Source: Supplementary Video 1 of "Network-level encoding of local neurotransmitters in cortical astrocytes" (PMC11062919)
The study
The authors use two-photon imaging of astrocytes in mouse visual cortex, mostly in acute slices, and apply or locally release GABA and glutamate signals to test how astrocyte calcium activity relates to these inputs.

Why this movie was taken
It belongs to the first experiments, in which receptor agonists are washed over the whole slice. This is an acute slice of primary visual cortex (V1) from a young mouse, with astrocytes expressing the calcium indicator GCaMP6f (brighter when calcium rises). Baclofen (50 µM), a GABA-B receptor agonist, is added to the bath; tetrodotoxin blocks neuronal action potentials. Left: raw movie. Right: same field with events detected by AQuA software overlaid, each colour an individual event. The word "Baclofen" at upper right appears when the drug enters the chamber. The pia is at the top; the 810 × 810 µm field covers most or all cortical layers. Images were acquired at 1.4 Hz, played at 60 frames/s; no clock is printed. Scale bar 100 µm.

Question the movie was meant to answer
Does astrocyte calcium activity differ before and after baclofen arrives, and if so, how, when and where in the field?

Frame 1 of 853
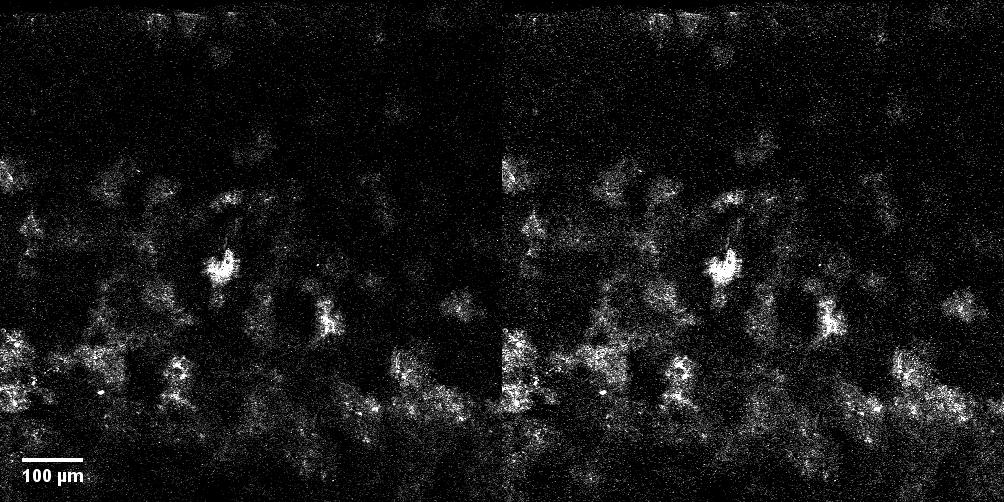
Cortical astrocytes fill this slice of V1, each with a soma and a bushy arbor of fine processes that surround synapses and contact vessels. In other work, neighbouring astrocytes tile the cortex with little overlap and are coupled by gap junctions. They sense transmitters through G-protein-coupled receptors, including GABA-B. This receptor is Gi/o-coupled and inhibitory in neurons, yet in astrocytes it can raise calcium. In prefrontal astrocytes that rise depends on phospholipase C, IP3 receptors and internal stores but not on Gi/o, which points to Gq coupling (PMC12257579); Gβγ released from Gi/o is another proposed route. Baclofen will test the response across the cortical depth. Tetrodotoxin removes spike-driven neuronal input, which favours a direct astrocyte response but doesn't exclude spike-independent signals from other cells.

The drug has not arrived, so this is the baseline. Most astrocytes show weak GCaMP6f signal, as fuzzy patches a few tens of micrometres wide that fit individual arbors. One mid-depth cell with a thin process toward the pia is far brighter, and several deeper territories are moderately bright, while the tissue beneath the pia is mostly dim. A single frame cannot separate high calcium from strong indicator expression or a cell's depth in the slice. AQuA marks no event yet, so ongoing activity, which astrocytes often show spontaneously, has to be judged from changes over time.

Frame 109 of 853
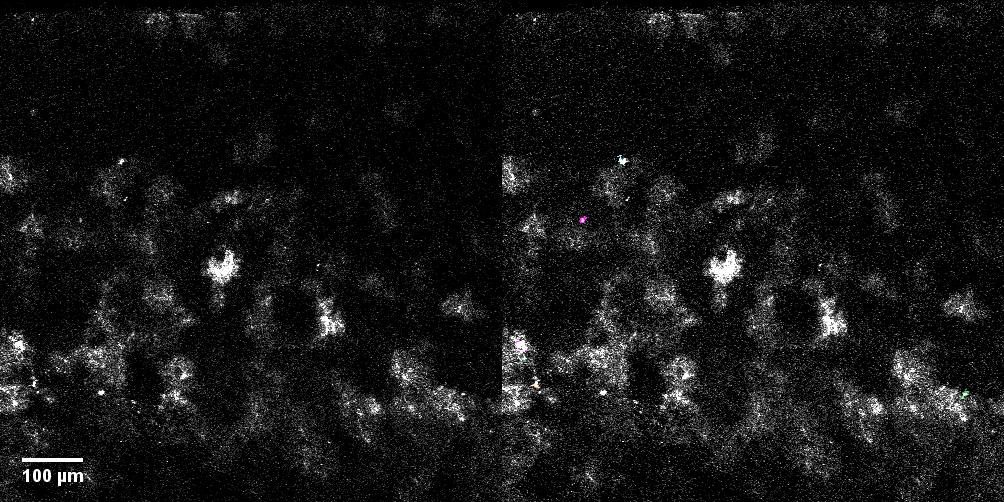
The astrocytes are spontaneously active before baclofen arrives, but the activity is sparse and local. Over about 77 s (at 1.4 Hz), AQuA marks only a few events at a time, most about 10-20 µm across and so smaller than an arbor. They appear at scattered depths, including one just below the pia. A moderately bright mid-depth cell more than doubled its signal at one edge, peaking near 64 s and taking about 25 s to rise and fade, while the rest of its territory stayed steady. A deeper cell now shows a similar local rise, and no wave passes to its neighbours.

Such microdomain events probably reflect brief calcium release from the endoplasmic reticulum or entry across the membrane of fine processes. With tetrodotoxin present, they don't need neuronal spikes, though spontaneous vesicle release could contribute. The smallest spots may be detection noise. The brightest cell barely changes, so its signal more likely reflects strong expression or sustained high calcium than a transient, although about a third of its core is saturated and would hide a rise. This is the background rate against which to judge baclofen.

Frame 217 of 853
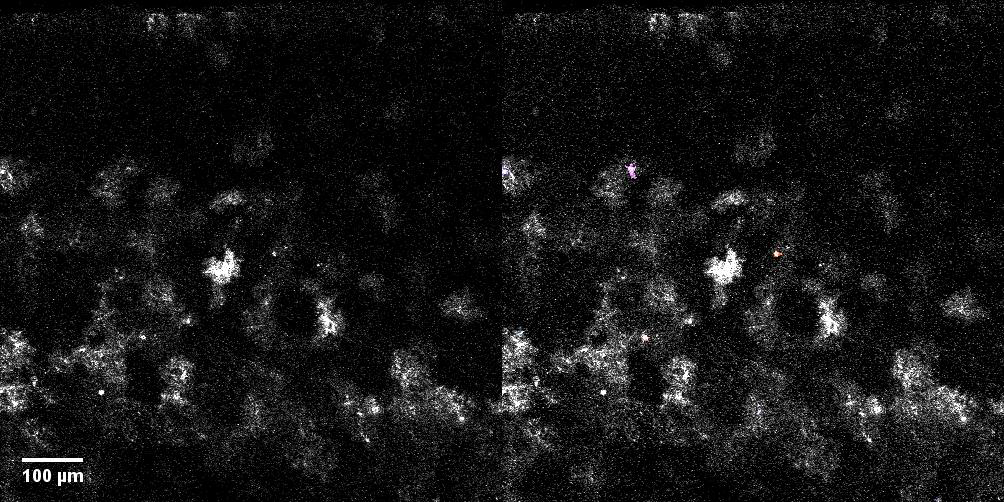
The astrocytes remain at baseline: baclofen is still not marked as present, and over this further 77 s AQuA flags only a handful of events at any sampled moment, with no build-up. The active sites keep changing, from a roughly 20 µm patch beside a mid-depth cell to a brief spot just beneath the pia and scattered points in deeper layers. Most are gone by the next sampled frame about 13 s later, while whole territories hold their brightness.

One upper mid-depth astrocyte now has an event at the margin of its arbor, about 20 µm from the site marked there earlier. Separate parts of one arbor, or closely overlapping neighbours, can thus activate at different times, consistent with calcium release being triggered locally and failing to spread. Low resting IP3 may keep it confined, though this movie cannot test that. The lack of drift makes this a usable baseline, against which a sustained or synchronous rise would stand out.

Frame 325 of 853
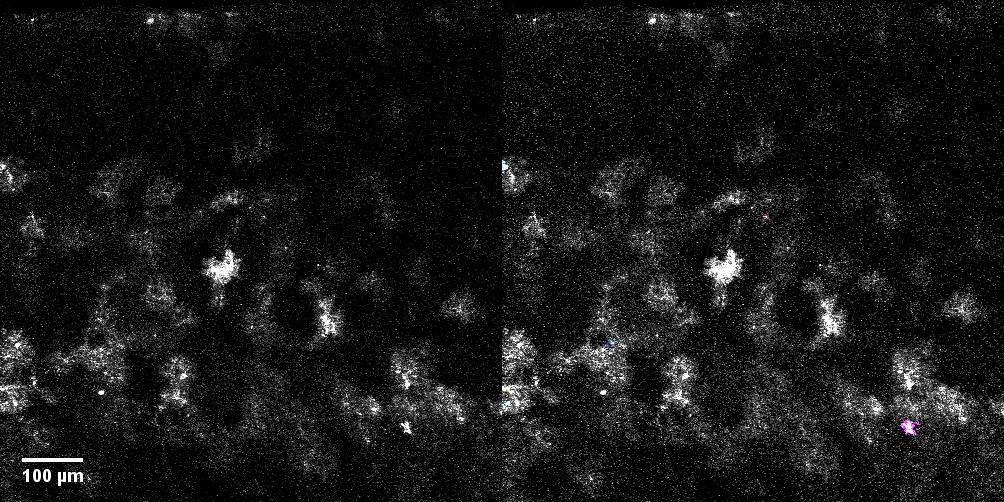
The astrocytes are still in their spontaneous regime. Baclofen is not yet marked, and about 230 s into the recording the sampled moments show from no AQuA events to a few, with no trend. The clearest new one is in a deep-layer astrocyte, where a patch roughly 25 µm across lit at about 226 s, fell nearly back within 3 s and is now bright again in the raw signal, higher than before. Adjacent territory does not join in, so this calcium rise is probably release confined to part of one arbor, and that part could fire twice within about 6 s even without drug.

A similar patch lit briefly about 140 µm below the pia, in tissue that otherwise looks nearly empty. Astrocytes there evidently express working GCaMP6f, so dimness at rest does not rule out a baclofen response in upper layers. One tiny site near the brightest cell was marked twice, 26 s apart, with a gap between. It may be a recurrent microdomain, which would argue against pure noise, though a flickering bright point could look the same.

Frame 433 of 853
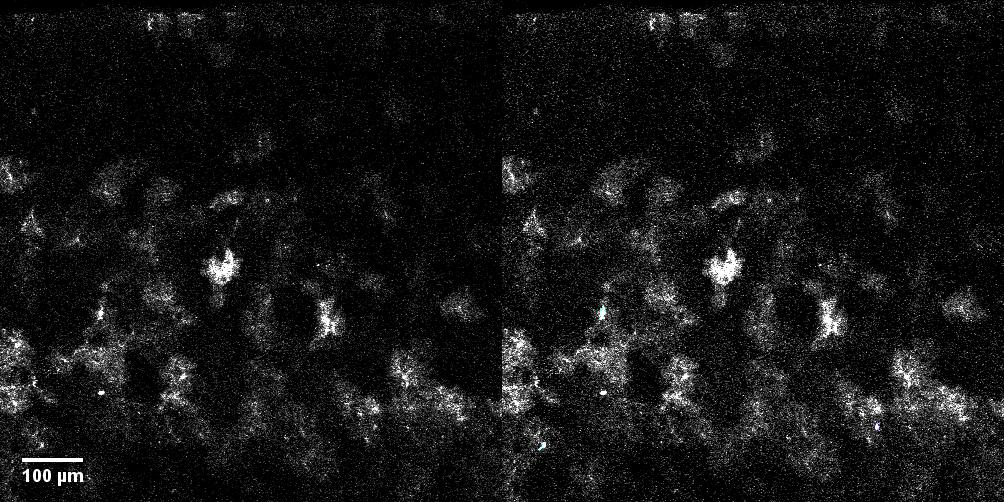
The astrocytes are still at baseline about 310 s in, with no baclofen marked and calcium rises confined to small parts of arbors. The deep-layer patch seen earlier was gone within 13 s, then a similar one appeared roughly 60 µm away and also faded within 13 s, so it was probably a separate domain or a neighbouring cell, not a spreading wave.

The most informative site is a thin, process-like structure in the deeper half of the cortex. It fired twice, near 294 and 307 s, reaching about twice its resting signal each time and falling almost to rest between. This supports recurrent microdomain activity better than the tiny flickering point did, and it occurs without any agonist. A mid-depth astrocyte's focal rise is no longer marked but remains faintly visible, which suggests calcium is still being cleared.

Marked sites went from none to about four, then three. That is too few to call a trend, and larger territories stayed steady.

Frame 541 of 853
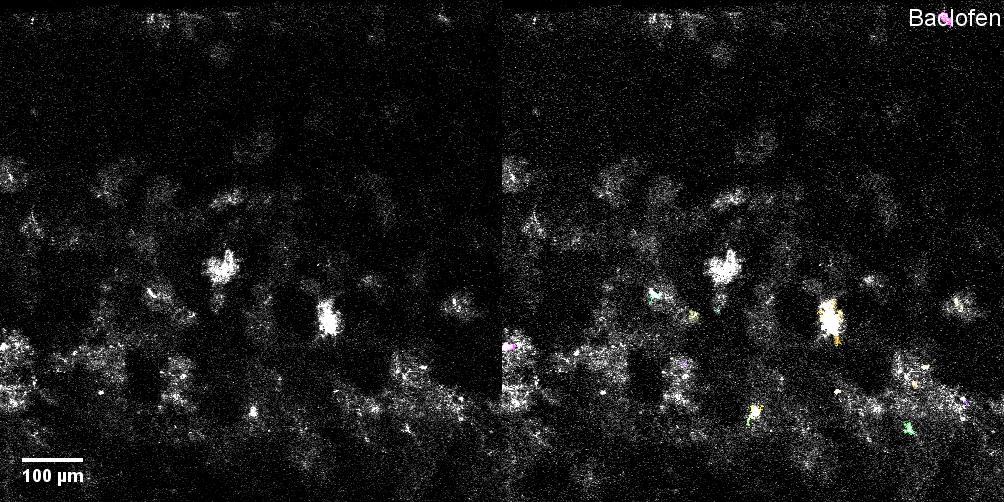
The astrocytes are starting to respond to baclofen, after a delay and one by one. The drug is marked from about 332 s, but some 15 s later activity still looks like baseline, with two small events. Marked sites then climb from about 370 s, and by 386 s some 14 are active at once, more than at any baseline moment (at most nine).

The clearest responder is a moderately bright mid-depth astrocyte, the one whose edge fired alone early in the baseline. It held steady until about 360 s, then brightened through most of its visible territory by about 378 s. It now has a near-saturated core with events along its margins. A deeper patch lit within the last 13 s, and a process site has stayed marked, or recurred, over about 26 s.

In somatosensory cortex, GABA-B microdomain responses to interneuron stimulation take about 15 s (PMC5758790), so the longer lag here probably adds drug penetration to slow intracellular signalling. Scattered onsets without a travelling front favour independent activation. Near the pia, a patch roughly doubled at about 350-360 s and two surface sites were marked later. Sites at or beside these places also fired before the drug, so they are weak evidence of a response; most of the added activity is mid-to-deep.

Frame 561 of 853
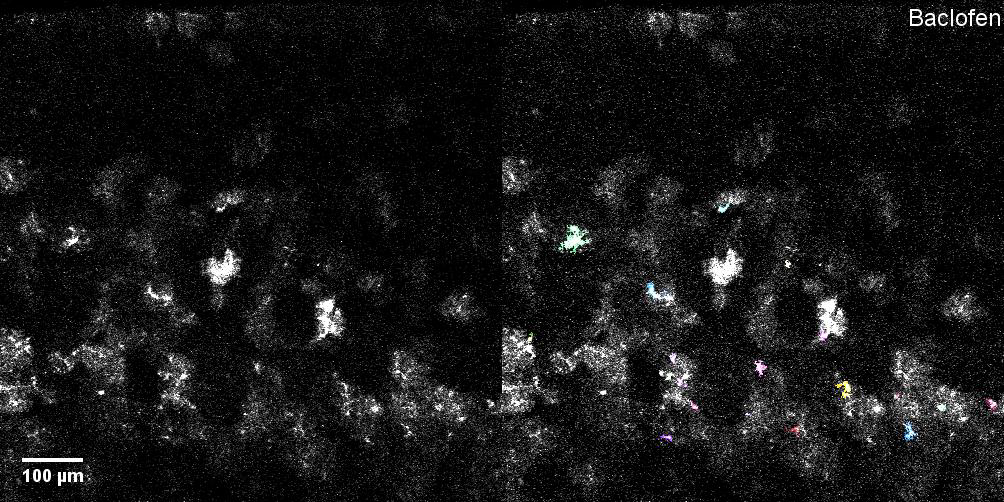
The astrocytes are now responding to baclofen in a sustained but asynchronous way: individual rises end within seconds while others begin elsewhere. By about 400 s, roughly 70 s after the drug was marked, some 15-20 sites are active, again above baseline, after a slight lull midway.

The clearest new responder is an upper mid-depth astrocyte. It began with a small focus near 391 s, and the event grew over about 9 s to 40-50 µm across, much of an arbor. That slow outward spread fits calcium-induced release recruiting neighbouring IP3 receptors, while nearby cells did not follow. A deeper astrocyte went from one spot to several. The deep patch faded within about 5 s. The earlier strong responder is losing its saturated core, yet its surrounding arbor is as bright as before or brighter, so calcium is redistributing outward or being released there while the core recovers.

The process site dimmed, then brightened again about 12 s later, so it recurs rather than staying continuously high. No event is marked beneath the pia at this moment.

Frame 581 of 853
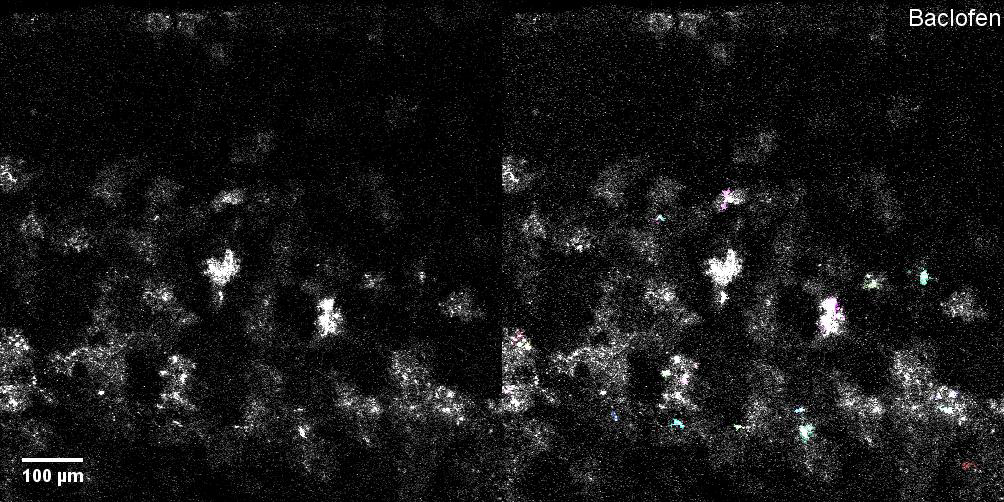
The astrocytes hold the baclofen response by rotating activity among sites: about 17 are active at 415 s, 83 s after the drug was marked, still well above baseline, with none beneath the pia.

The upper mid-depth responder shows the shape of a single rise. It stayed high from about 391 s until near 413 s, then fell in 2-3 s. AQuA splits it into two events, so event counts slightly overstate separate releases. A mid-depth neighbour instead shrank to a core over several seconds before fading.

In the deepest layers, one patch waned as another, about 20 µm away, grew over roughly 7 s. That could be release passing between domains of one arbor, or two independent sites. The earlier strong responder is re-brightening, with events moving from its lower to its upper margin, and another small site fired twice about 10 s apart. Such repeats fit continuing receptor drive with IP3 receptors and stores cycling through recovery, though neither is visible here.

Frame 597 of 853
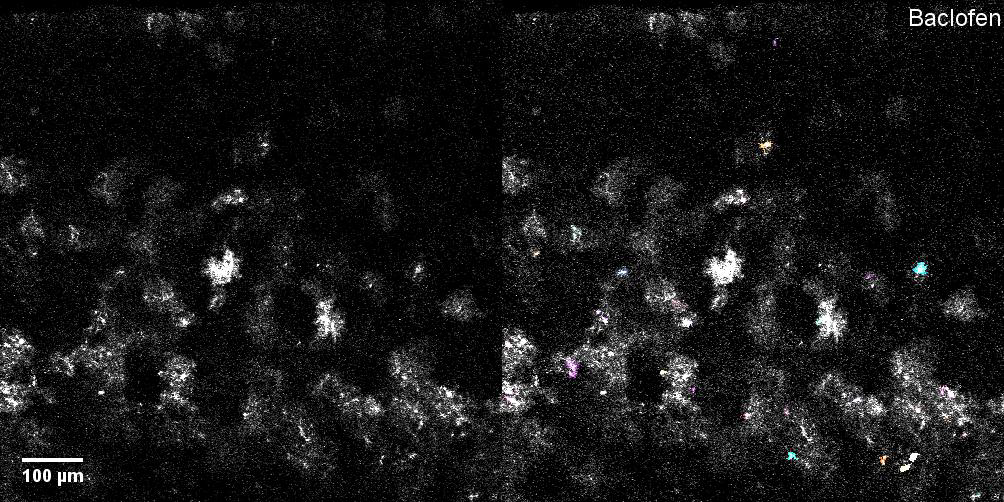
The astrocytes keep responding, and the response now extends into upper cortex. By about 426 s, 94 s after baclofen was marked, some 20 sites are active. A dim astrocyte roughly 220 µm below the pia gained a small focus by 423 s that is also bright in the raw signal. A second site, about 170 µm deep, doubled in the raw signal near 422 s for about 3 s, above anything it showed during the baseline. A smaller spot within about 60 µm of the pia is weaker evidence, because a nearby site also fired before the drug. Upper cells can therefore be active in baclofen, though such events remain few.

In a mid-depth cell, calcium moved from a compact patch into a thin branch over about 6 s, then a new event appeared beside the original site. Release apparently spread along one process and restarted. In a deep astrocyte, a patch dimmed, then a process about 45 µm long lit at the same place and was fading by 426 s. A separate 20 µm deep patch lit for several seconds, and as it faded an adjoining process began to brighten, so that rise passed along rather than simply ending.

The earlier strong responder dimmed gradually, probably as pumps outpaced release. Neighbours still don't fire together, so shared receptor drive seems to leave timing to each local domain.

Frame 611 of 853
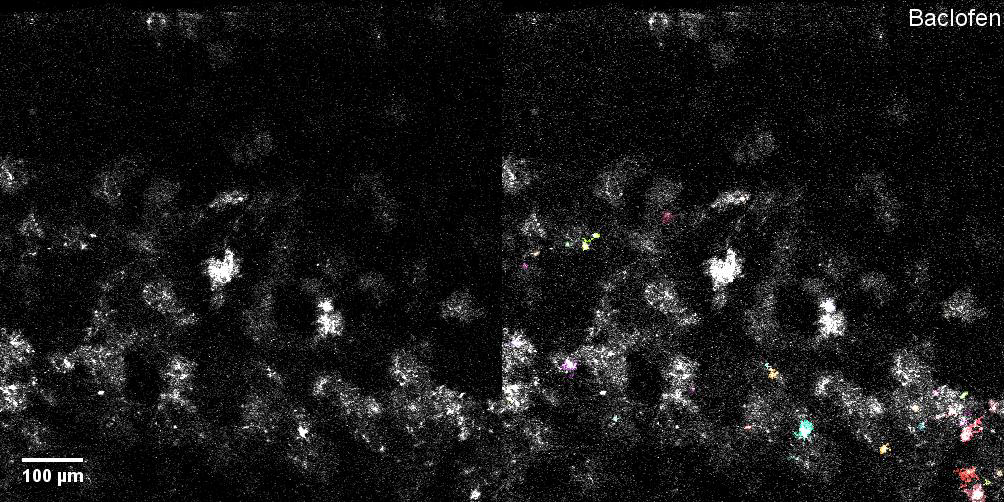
The astrocytes are still responding to baclofen locally, but activity is now densest in deep tissue about 105 s after the drug was marked. In a deep-layer cluster, a small patch at the slice-field edge was already active, a second site about 110 µm nearer the pia joined by 431 s, and tissue beside the first patch lit by 435 s. Because the distant site came before the intervening one, a simple wave between them is unlikely. Their overlap in time could reflect shared receptor drive, coupling or chance.

The deep astrocyte that had fired as a patch near 413 s and along a process near 421 s now fires again at the same place. Fragments lit at about 430 s and became a compact patch of roughly 30 µm within a few seconds, bright to 436 s. Three rises within about 22 s suggest that release here restarts before stores are exhausted. Nearer the pia, a separate process about 40 µm long has brightened severalfold since 426 s with hardly any AQuA mark, so event counts miss some slow rises.

Beaded spots also lit in the upper mid-depth astrocyte, while the upper-layer focus weakened, flickered and was gone by 436 s. The early strong responder has just brightened again at its pia-facing end, so far unmarked.

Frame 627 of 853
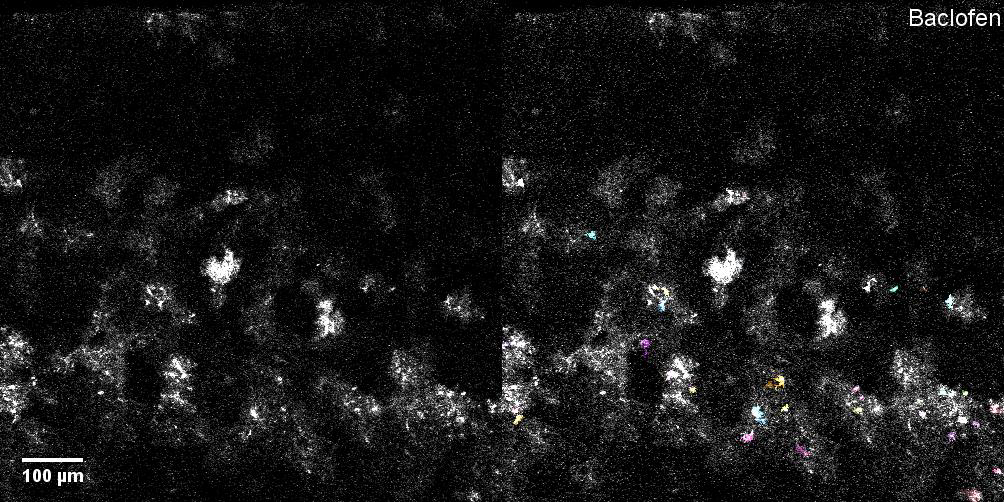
The astrocytes sustain the baclofen response at about 448 s, 116 s after the drug was marked, with some 20 small sites active as the large deep events end. In the deep-layer cluster, the patch nearer the pia ended by about 440 s, while the patch at the field edge stayed high until about 444 s and then dimmed. The deep process that had been rising since 426 s peaked near 441 s and is fading. The recurrent compact deep patch also faded, and another lit roughly 80 µm away about 6 s later. That gap suggests separate domains, not one travelling wave.

A mid-depth astrocyte brightened from a focus near 439 s into a partial ring around a dark centre, probably processes around a soma or vessel. Near the slice-field edge, one arbor's margin fired, faded, then fired again about 20 µm away, which two neighbouring domains would explain. Another deeper site stayed active throughout, so event durations vary widely.

Two upper-layer spots appeared and went within seconds, one within about 50 µm of the pia. The other is in the territory about 170-190 µm deep that fired near 422 s, so at least one upper astrocyte site is recurring. The early strong responder's pia-facing end stayed well above its previous level for several seconds before dimming, so that unmarked rise was real.

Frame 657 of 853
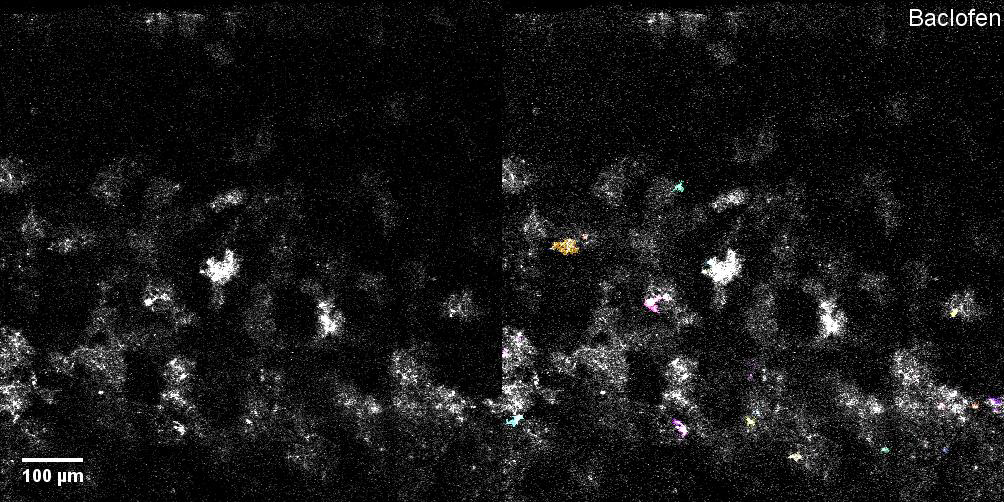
The astrocytes keep up the baclofen response at about 469 s, 137 s after the drug was marked, with roughly 15-20 sites still active and different territories taking turns. In a deep-layer astrocyte beside a dark, possibly vascular gap, the pia-facing part brightened sharply by 451 s, stayed high until about 459 s and faded by 466-470 s, with little AQuA marking. Just deeper, a separate focus stayed marked for some 18 s and enlarged, so release there outlasted its neighbour's.

The partly ring-shaped mid-depth cell dimmed by 466 s, then fired again within 4 s along a different margin. A new margin need not wait for the first to recover, so this fits separate release domains within one arbor taking turns. The upper mid-depth astrocyte that lit from about 391 to 413 s held only a tiny spot from 462 s, then began to rise again, marked across about 45 µm by 469 s although its raw signal is still only moderately raised. That spot may have seeded the wider release, or the arbor crossed threshold independently. One focus about 170 µm below the pia faded within seconds, again in the recurring upper territory.

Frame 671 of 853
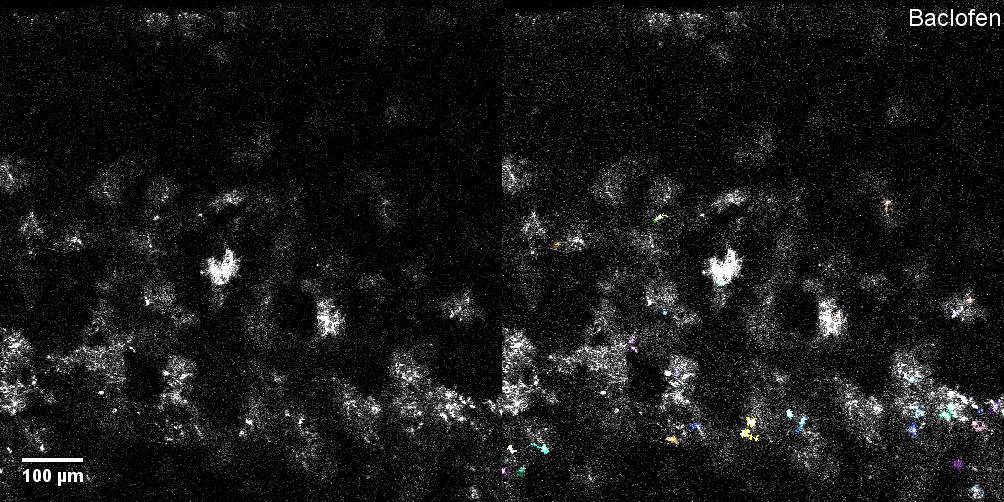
The astrocytes shift again from arbor-wide rises to many small ones, and by about 479 s, 147 s after the drug was marked, roughly 20 sites are active, mostly in deep cortex. The upper mid-depth astrocyte reached a peak near 475 s. Its mark then shrank to a margin within 4 s, but its core is still visibly bright at nearly twice the resting signal, so release has dipped rather than ended. The partly ring-shaped cell contracted to a spot by 474 s; that focus lost its mark by 478 s yet remains bright. Shrinkage toward one focus suggests that clearance wins across most of the arbor while a last release site persists.

Deeper, a small focus split or spread into two adjoining patches by 474 s and stayed active. As an elongated event nearby faded, small foci lit beside it, and several more appeared in the deep-layer cluster at the slice-field edge. These fit local domains firing under shared drive, though passage between neighbours is possible.

A focus about 170 µm below the pia lasted around 7 s, and another lit near 330 µm, so upper activity persists but stays sparse.

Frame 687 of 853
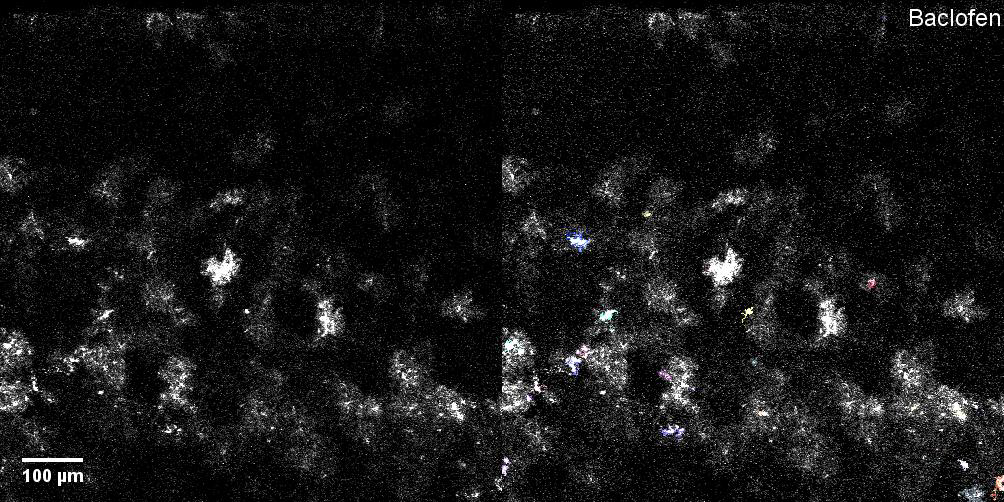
The astrocytes keep up the baclofen response at about 490 s, 159 s after the drug was marked, and the most prominent rise is in an upper mid-depth cell rather than the deep-layer cluster. This is the astrocyte about 390 µm below the pia that had dipped near 478 s. It brightened again by 481 s and reached a higher peak near 487 s, about 35 µm across, without having returned to rest. Release evidently restarted in the same arbor before clearance was complete.

Deeper, two small foci about 90 µm apart rose within about 1.5 s of each other, near 488 and 489 s, and peaked together. That is faster than a calcium wave usually travels between astrocytes, so either something shared triggered both or this is chance, since one pair could align by luck. A nearby process-like site fired, faded within about 4 s and lit again as a differently shaped event.

In the deepest tissue, one patch brightened for several seconds and faded as another lit at the slice-field edge. A brief mark about 180 µm below the pia, faint in the raw signal, again shows that upper responses stay sparse.

